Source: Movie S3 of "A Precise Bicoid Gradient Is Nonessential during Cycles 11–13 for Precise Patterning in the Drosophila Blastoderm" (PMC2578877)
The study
The authors hold living Drosophila embryos in a microfluidic device where two laminar streams can keep the two halves at different temperatures. They film cytoplasm, nuclei or the Bicoid protein before cellularization, and examine later patterning.

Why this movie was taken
It is the temperature-step case for nuclei at the embryo surface; a companion movie shows an embryo at uniform 23°C. One dechorionated embryo expressing His2AvD-GFP (histone-eGFP), which labels nuclei, is shown in false-colour blue. Single panel: anterior left, in the 20°C stream; posterior right, in the 27°C stream. The flowing liquid is PBS buffer. Multi-point confocal, ×20 objective; 30 to 34 planes from surface to mid-plane were taken at each time point. The methods give 45 s between time points during nuclear division cycles 11–13, for 30 to 40 min; the file has 44 frames. No clock or scale bar is visible in the frames supplied; how the planes were combined is not stated.

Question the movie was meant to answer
How do the positions and divisions of surface nuclei change over time along the embryo when its two halves are at different temperatures?

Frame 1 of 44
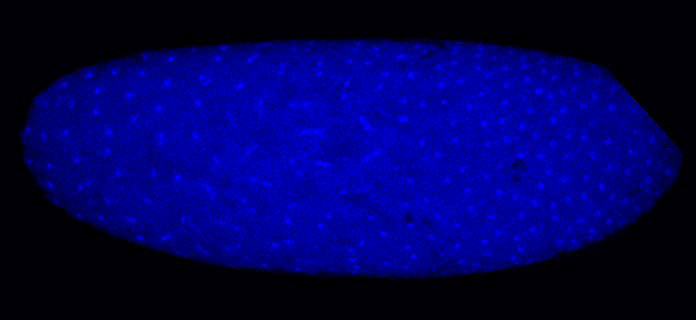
This is a *Drosophila* embryo at the syncytial blastoderm stage: one large cell in which many nuclei share a cortical cytoplasm without membranes between them. Each nucleus and its centrosomes organise a surrounding cap of microtubules and actin, which keeps neighbours apart. From other work, Cdk1–cyclin activity drives rapid, nearly synchronous mitoses, which usually sweep across the surface as waves, and higher temperature shortens each cycle. Maternally supplied His2Av-GFP marks chromatin, and the strong haze between nuclei is probably its unincorporated cytoplasmic pool. The experiment asks whether one shared cytoplasm keeps its nuclei in step when the anterior sits at 20°C and the posterior at 27°C, or whether each half runs at its own pace.

The halves already differ. Nuclei in the warm posterior are closely and fairly evenly spaced, while those in the cool anterior are sparser, as expected if the posterior has completed about one more division. Around the middle and in the adjoining anterior half, chromatin forms short bars and elongated or paired spots, suggesting metaphase plates or separating chromatids, so these nuclei are probably in mitosis while posterior nuclei appear as compact single dots. One frame cannot establish the cycle number, and unequal arrival of nuclei at the surface could also contribute to the density difference.

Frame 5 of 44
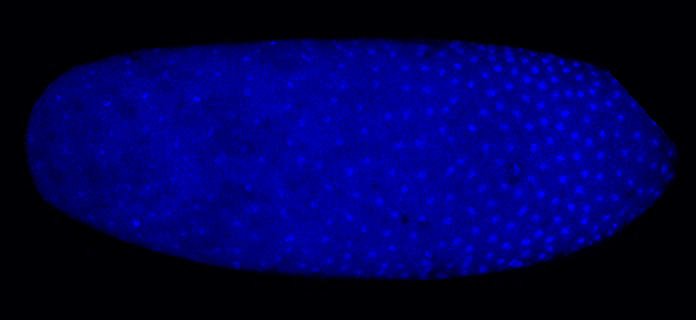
The sheet of surface nuclei is sweeping toward the warm posterior, where nuclei enter interphase ahead of the anterior ones. Mid-embryo nuclei move back by about 6% of embryo length in the first 45 s and about 3% in the third, and have almost stopped by 3 min, while dark surface marks barely move. Flow brakes first in the posterior. Meanwhile posterior chromatin grows from small dots into larger, rounder, brighter nuclei, first near the posterior and then toward mid-embryo, and the haze between them darkens. This fits nuclear envelopes re-forming after mitosis, chromatin decondensing, and nuclei importing His2Av-GFP as Cdk1 activity stays low. Crowding there probably combines a division completed near the start with this inflow.

Around the middle, bars give way to more evenly spaced dots. In the anterior, compact single dots become streaks and then faint close pairs about 1.5 to 2 min in, as expected of anaphase and telophase, so cool nuclei are now making the division that posterior nuclei had probably just finished. Anterior nuclei stay small and faint as the cortex turns patchy, probably because it is stretched, though slight sinking could also dim them. A natural mitotic wave, which in other work starts at the poles (PMC3616919), could contribute to the lag alongside temperature.

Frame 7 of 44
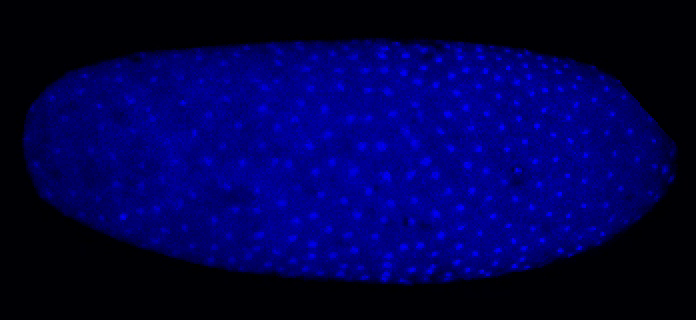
The warm posterior nuclei are probably entering the next mitosis while those at mid-embryo are still in interphase. Posterior nuclei shrink from large, soft-edged spots to small, sharp dots over about 90 s, first near the pole and then toward the middle, without visibly splitting. This fits rising Cdk1 activity condensing chromatin. Their surroundings brighten, so some unbound His2Av-GFP may be leaving the nuclei as envelopes become permeable, although a depth change could contribute. Mid-embryo nuclei enlarge and anterior nuclei become more distinct, consistent with later interphase entry.

The sheet has also reversed: mid-embryo and posterior nuclei travel anteriorly by about 5% of embryo length, past a dark surface mark that stays nearly still, and posterior nuclei spread apart. In other work, cell-cycle-linked cortical contractility and cytoplasmic flow redistribute nuclei; something similar may act here. Spacing is now more even, which fits the earlier posterior inflow being undone and the anterior nuclei having divided since, so it does not argue against an earlier division lead in the posterior.

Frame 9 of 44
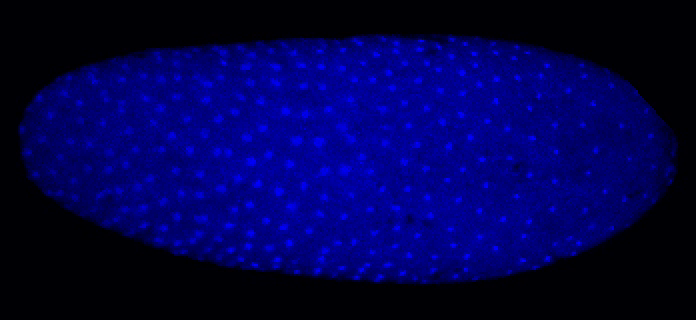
The surface nuclei are travelling toward the cool anterior as a sheet, with no division to account for the change. A recognisable mid-embryo pair moves forward by about a tenth of embryo length in roughly 90 s, while dark surface marks stay nearly still, so the whole embryo is not sliding. Posterior nuclei spread apart and anterior nuclei crowd together, without clear splitting in either place. Density at one moment therefore reports transport as much as division, and cannot tell which half is ahead in division number.

Posterior chromatin remains in small, sharp dots, and this compact state extends toward mid-embryo, consistent with mitotic entry advancing forward. Farther anterior, nuclei are larger and clearer, as expected of interphase. In other work on earlier cycles, contraction of part of the cortex drives a cytoplasmic flow that carries nuclei, and Cdk1 and cyclin B affect actomyosin (PMC9259616). Probably the lagging anterior cortex contracts while the posterior relaxes, pulling nuclei forward; temperature would then act through unequal timing, though myosin is not labelled here.

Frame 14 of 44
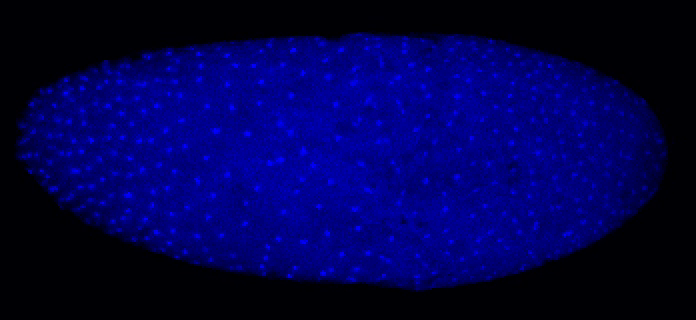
The warm posterior nuclei have now divided, and division is sweeping forward toward nuclei still preparing for it. About 90 s into the interval, chromatin near the posterior pole stretches into short streaks, then resolves into close pairs of small dots, as expected of anaphase and telophase. Similar streaks and pairs then appear progressively nearer mid-embryo, and the posterior becomes densely populated. Unlike the earlier crowding, this rise comes mainly from visible splitting.

Nuclei in the anterior half meanwhile shrink from broad, soft spots to sharp dots, mostly without separating. Probably Cdk1 activity has risen here too, so they are condensing chromatin about a mitotic phase behind the posterior.

The sheet first keeps moving forward, packing the anterior and leaving mid-embryo sparse, then stalls at the middle and turns back. In the last 45 s, mid-embryo nuclei move posteriorly by about 2–3% of embryo length and those just behind by nearly 4%, while nuclei near the anterior pole have almost stopped. The turn starts behind mid-embryo, where daughters are leaving mitosis, as anterior chromatin condenses. That supports, without proving, the idea that interphase cortical contraction pulled nuclei forward and mitotic entry relaxed it. A natural mitotic wave could still contribute alongside temperature.

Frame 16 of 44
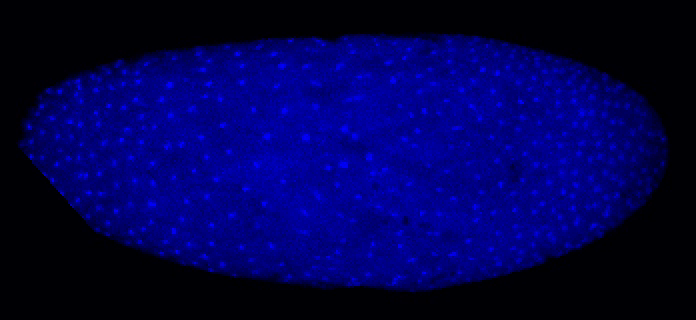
The sheet of nuclei is now in full flow toward the warm posterior, just as those nuclei enter interphase. Recognisable pairs near mid-embryo move back by about a tenth of embryo length in 90 s, at a nearly steady 5% per 45 s, while dark surface marks stay almost still. Posterior chromatin meanwhile grows from small daughter dots into larger, rounder nuclei with darker surroundings, as expected of envelope re-formation and His2Av-GFP import. Crowding there now probably combines division with inflow, while anterior nuclei spread apart.

Around and behind mid-embryo, streaks and close pairs show that the division wave is still advancing. Most anterior nuclei remain compact single dots, so they are probably still in mitosis.

This backward flow strengthens the contractility idea: whichever half is in interphase, with low Cdk1 activity, probably contracts its cortex and pulls nuclei toward itself while the mitotic half yields. Myosin remains unseen, so a cytoplasmic flow with another driver is possible.

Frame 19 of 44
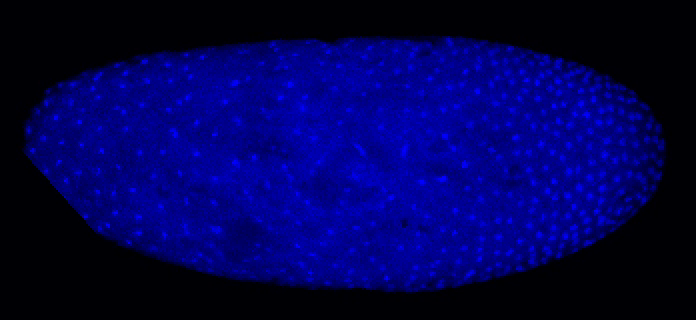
The sheet of nuclei keeps flowing toward the warm posterior, now fast enough to strip the middle and anterior of much of their surface chromatin. Two bright mid-embryo nuclei travel about 15% of embryo length in roughly 135 s, at a fairly steady pace, while the dark surface marks barely move. They also drift apart slightly, so the cortex there is probably being stretched. Near the posterior pole the nuclei are already braking, from about 2–3% to under 1% of embryo length per 45 s, while they grow larger and rounder and pack together in interphase. Most of the new crowding there is probably inflow.

The same two nuclei change from compact spots to narrow streaks, consistent with anaphase onset. The streaks lie across or oblique to the flow, so smearing by movement is unlikely. Division is therefore still under way at mid-embryo, and some anterior nuclei also look elongated or paired.

Dim patches opening at mid-embryo may be thinned cortex over yolk. Sustained pull toward the interphase half fits the contractility idea, and the early braking may mean that packed posterior nuclei resist further inflow, though myosin remains unseen.

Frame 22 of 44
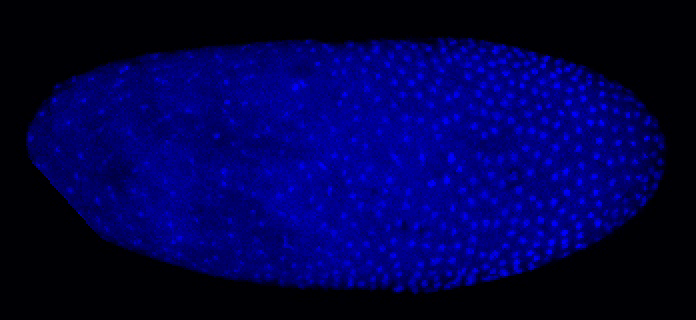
The sheet's rush toward the posterior is stopping at mid-embryo, and the packed posterior nuclei are now spreading forward. Two bright streaked nuclei just behind mid-embryo move back by about 4% of embryo length in the first 45 s, then slow and stall, while posterior nuclei already drift forward by up to about 1% per 45 s. Farther anterior, nuclei still move posteriorly, so the change of direction spreads from the warm half.

The interphase zone extends forward too: large, round, bright nuclei now reach mid-embryo, as expected of His2Av-GFP import after division. The two streaks nevertheless stay single for the whole interval while their neighbours round up, so these nuclei have probably failed to separate their chromosomes. Anterior chromatin is finally separating: a touching pair splits within about 45 s, and many nuclei become faint small doublets, consistent with anaphase or telophase. The darker anterior cortex is probably stretched, though depth may contribute.

Most posterior chromatin still looks decondensed, but the nuclei nearest the pole are just starting to shrink. Mitotic entry there could therefore help start the forward drift, although the braking came first. Newly interphase mid-embryo cortex may also be contracting against the posterior, and elastic recoil could contribute.

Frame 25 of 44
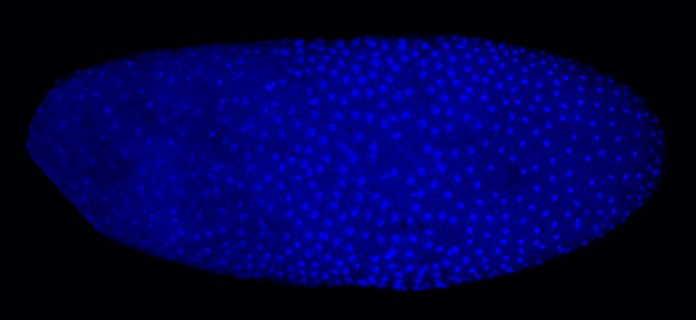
The warm posterior nuclei are entering another mitosis while mid-embryo nuclei are in interphase, and the sheet is again accelerating toward the cool anterior. Posterior nuclei shrink from broad, soft spots to small, sharp dots, first near the pole and then farther forward, without visible splitting. This fits chromatin condensing as Cdk1 activity rises. Large, round nuclei now crowd the middle and the adjoining anterior half, while farther forward they stay faint and small, probably just leaving mitosis. The two bright rods at mid-embryo remain unsplit among these round neighbours, which strengthens the reading of a failed division.

Posterior nuclei move forward by about 5% of embryo length in 135 s, roughly half of it in the last 45 s, and spread apart while dark surface marks stay still. A bright pair anterior of the middle first stalls, then follows.

The flow builds up as condensation spreads from the posterior pole, slowly while only the polar nuclei are shrinking and faster once much of the posterior is compact. Interphase cortex at mid-embryo probably pulls, and the posterior yields more as it enters mitosis. This repeats the first forward flow, favouring cell-cycle-linked cortical contraction over elastic recoil alone, though myosin remains unseen.

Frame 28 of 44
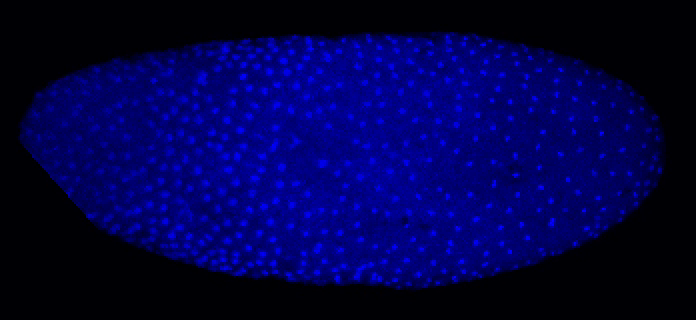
The surface sheet is in full flow toward the cool anterior, whose nuclei are now in interphase while the warm posterior is in mitosis. The bright pair anterior of mid-embryo advances by about 11% of embryo length in 135 s at a fairly steady pace, past nearly stationary dark surface marks. Anterior nuclei become rounder and clearer, consistent with decondensation and His2Av-GFP import, and crowd as others flow in, without visible splitting.

Posterior chromatin stays compact, and a few dots look like short bars, possibly metaphase plates or the start of separation; paired daughters are not clear. Compact dots also reach mid-embryo, through condensation there, forward transport of posterior nuclei, or both. The middle becomes sparser, as expected if its cortex stretches.

The anterior end also extends by about 1% of embryo length, so some cytoplasm is probably displaced forward too. Anterior interphase contraction against a yielding mitotic posterior fits this, though neither myosin nor deeper flow is visible.

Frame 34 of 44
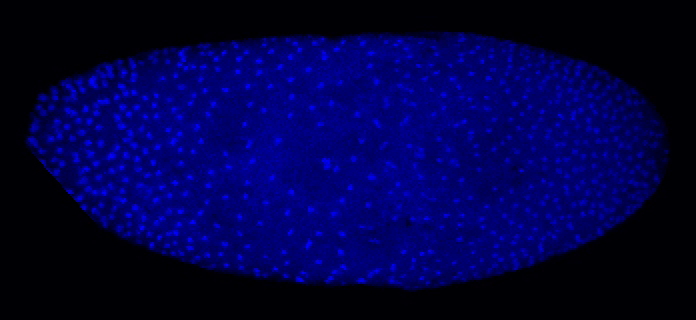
The division wave is sweeping forward again, and the surface sheet is starting to turn back toward the warm posterior. Over about 4.5 min, compact posterior chromatin resolves into many small daughters. Short streaks and pairs then appear progressively farther forward, reaching mid-embryo as anaphase or telophase spreads. Behind them, posterior nuclei become larger and rounder, probably as envelopes re-form and His2Av-GFP is imported.

The cool anterior nuclei first pack toward their pole and brighten in interphase, then shrink to sharper dots without clear splitting, consistent with condensing chromatin. A bright mid-embryo cluster moves forward by about 3–4% of embryo length, stalls about 2–3 min in, then returns by a similar distance, faster at the end. Nuclei near the anterior pole mostly stall, and the anterior tip retracts by about 1%.

The turn again coincides with posterior mitotic exit and anterior condensation, strengthening the idea that a phase lag drives alternating cortical pull. Elastic recoil or yolk flow may add to it.

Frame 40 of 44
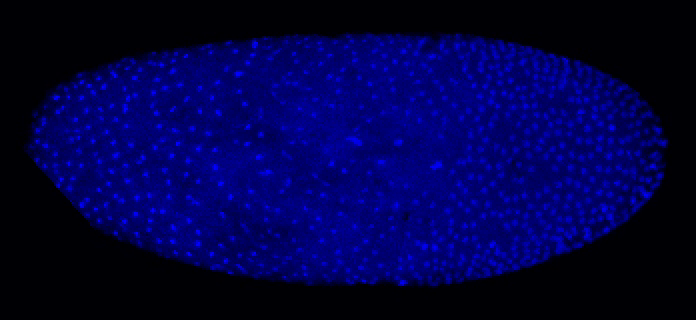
The warm posterior is back in interphase, and the surface sheet flows hard toward it before beginning to brake from that side. A bright mid-embryo cluster travels about 17% of embryo length in 4.5 min, speeding up for the first 3 min, then slowing to less than half its peak speed. A second cluster anterior to it keeps moving without braking, so the gap between them first widens, then narrows. The cortex between them is probably stretched, then compressed.

Posterior nuclei enlarge, round up and pack closely, as expected of His2Av-GFP import plus inflow. Streaks and tiny pairs reach just anterior of the middle, consistent with anaphase or telophase, while farther forward most chromatin stays as compact, widely spaced dots.

This repeats the earlier posterior flow, including braking without visible condensation in the posterior. Newly interphase cortex nearer the middle may be pulling back, though elastic resistance of the crowded posterior is equally plausible. The bright clusters never resolve into spaced daughters, so they may be collided or misdivided nuclei.

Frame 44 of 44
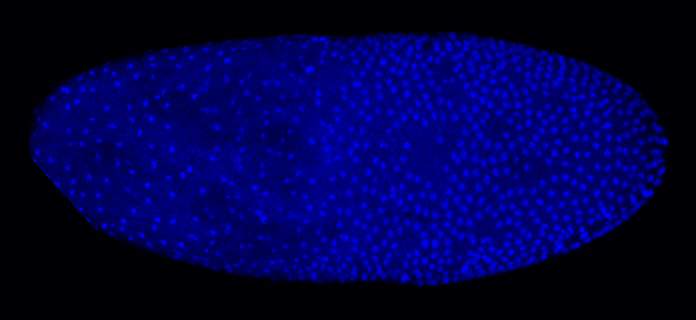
The interphase state is spreading forward from the warm posterior, and the braking of the sheet follows it. Large, round, His2Av-GFP-rich nuclei now reach slightly anterior of mid-embryo, while streaks and faint pairs farther forward show cool nuclei reaching anaphase or telophase. Nearest the anterior pole, chromatin is still mostly compact single dots. A bright anterior nucleus or cluster moves back by about 11% of embryo length in 3 min, slowing little, whereas mid-embryo clusters slow sooner and the rearmost had nearly stopped. The anterior is left sparse, with patches of probably stretched cortex.

That rearmost cluster is still bright after 90 s but gone 45 s later, as its neighbours round up in interphase, and a nucleus-free gap then lies near its position. In other work, nuclei that fail mitosis are lost from the cortex and leave gaps, more often where nuclei are crowded or out of step (PMC13197460); probably this happened here, though the descent is unseen.

Across the movie, the warm half led the end of one division round and two further visible rounds, with the sheet swinging back and forth between them. This supports phase-lagged cortical pull, but temperature's share needs the uniform 23°C comparison.

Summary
The syncytial embryo keeps its nuclei in one shared cortical layer, so cell-cycle timing and surface movement are linked. At the start, posterior nuclei were probably just leaving mitosis, the anterior divided about 2 min later, and the sheet was already sweeping toward the posterior. Posterior nuclei were in interphase by 3 min and condensed their chromatin from about 4 min, as the sheet turned and flowed forward until about 8 min. Posterior nuclei divided at about 7.5–8 min, and division spread toward the anterior. The sheet turned back at about 9–10 min and rushed posteriorly until about 15 min, leaving the middle and anterior sparse; posterior nuclei were in interphase by 11–14 min. Anterior chromatin separated only near 14–16 min. The sequence then repeated: posterior condensation and forward flow (about 16–22 min), posterior division at about 21–22 min, and backward flow from about 23 min to the end, when some anterior nuclei were again separating. Probably interphase cortex, with low Cdk1 activity, contracts and pulls nuclei from the yielding mitotic half. Neither Cdk1 nor myosin was imaged.

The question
The movie answers the descriptive question clearly. Warm posterior nuclei divide first, with anaphase and telophase spreading forward (frames 11–22 and 29–44), so the halves are out of step. The nuclei also shuttle along the embryo: backward in frames 1–4, forward in frames 5–11, backward in frames 13–21, forward in frames 21–31 and backward in frames 32–44, at up to about 6% of embryo length per frame. Density therefore reflects both division and transport: anterior crowding in frames 9 and 28, posterior crowding in frames 5, 19 and 44. Causation is only partly answered. In the uniform 23°C companion, mitosis starts at both poles and reaches the middle about one frame later, and nuclei move by at most about 2% of embryo length per frame, hardly at all at mid-embryo. This contrast supports a role for the temperature step, but it is one embryo each; more embryos and a reversed step would be needed.

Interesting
1. The anterior lag grows. Anterior separation followed posterior division by roughly 2 min at the start (inferred), by about 7–8 min in the next round (frames 11 to 20–22), and by about 10 min or more in the last (frames 29–30 to 43–44, with the anterior pole not yet divided). Each half may keep its own pace despite shared cytoplasm. Confidence is moderate, because moving nuclei may change temperature and later cycles are naturally longer. Tracking nuclei with a Cdk1 biosensor over more cycles would test this.

2. The backward flow brakes in the posterior before chromatin there visibly recondenses (frames 16–20 and 38–44); the next forward drift begins about when the polar nuclei start to shrink (frames 20–22). Newly interphase mid-embryo cortex may pull back, or the crowded posterior may resist compression. The braking is fairly certain, its cause is not. Imaging myosin, cutting cortex with a laser and inhibiting Rho kinase could separate these.

3. Some mid-embryo nuclei seem to fail division. Two bright rods stay unsplit for about 5 min while neighbours divide and enter interphase (frames 18–25), and a bright cluster in the next round vanishes between frames 42 and 43, leaving a nucleus-free gap. In other work, crowding and division asynchrony raise mitotic failure and loss of cortical nuclei (PMC13197460), so stretched, out-of-step cortex may be prone to it. Confidence is moderate for the failed divisions and low to moderate for loss into the yolk; deeper imaging with centrosome and DNA-damage markers would test it.

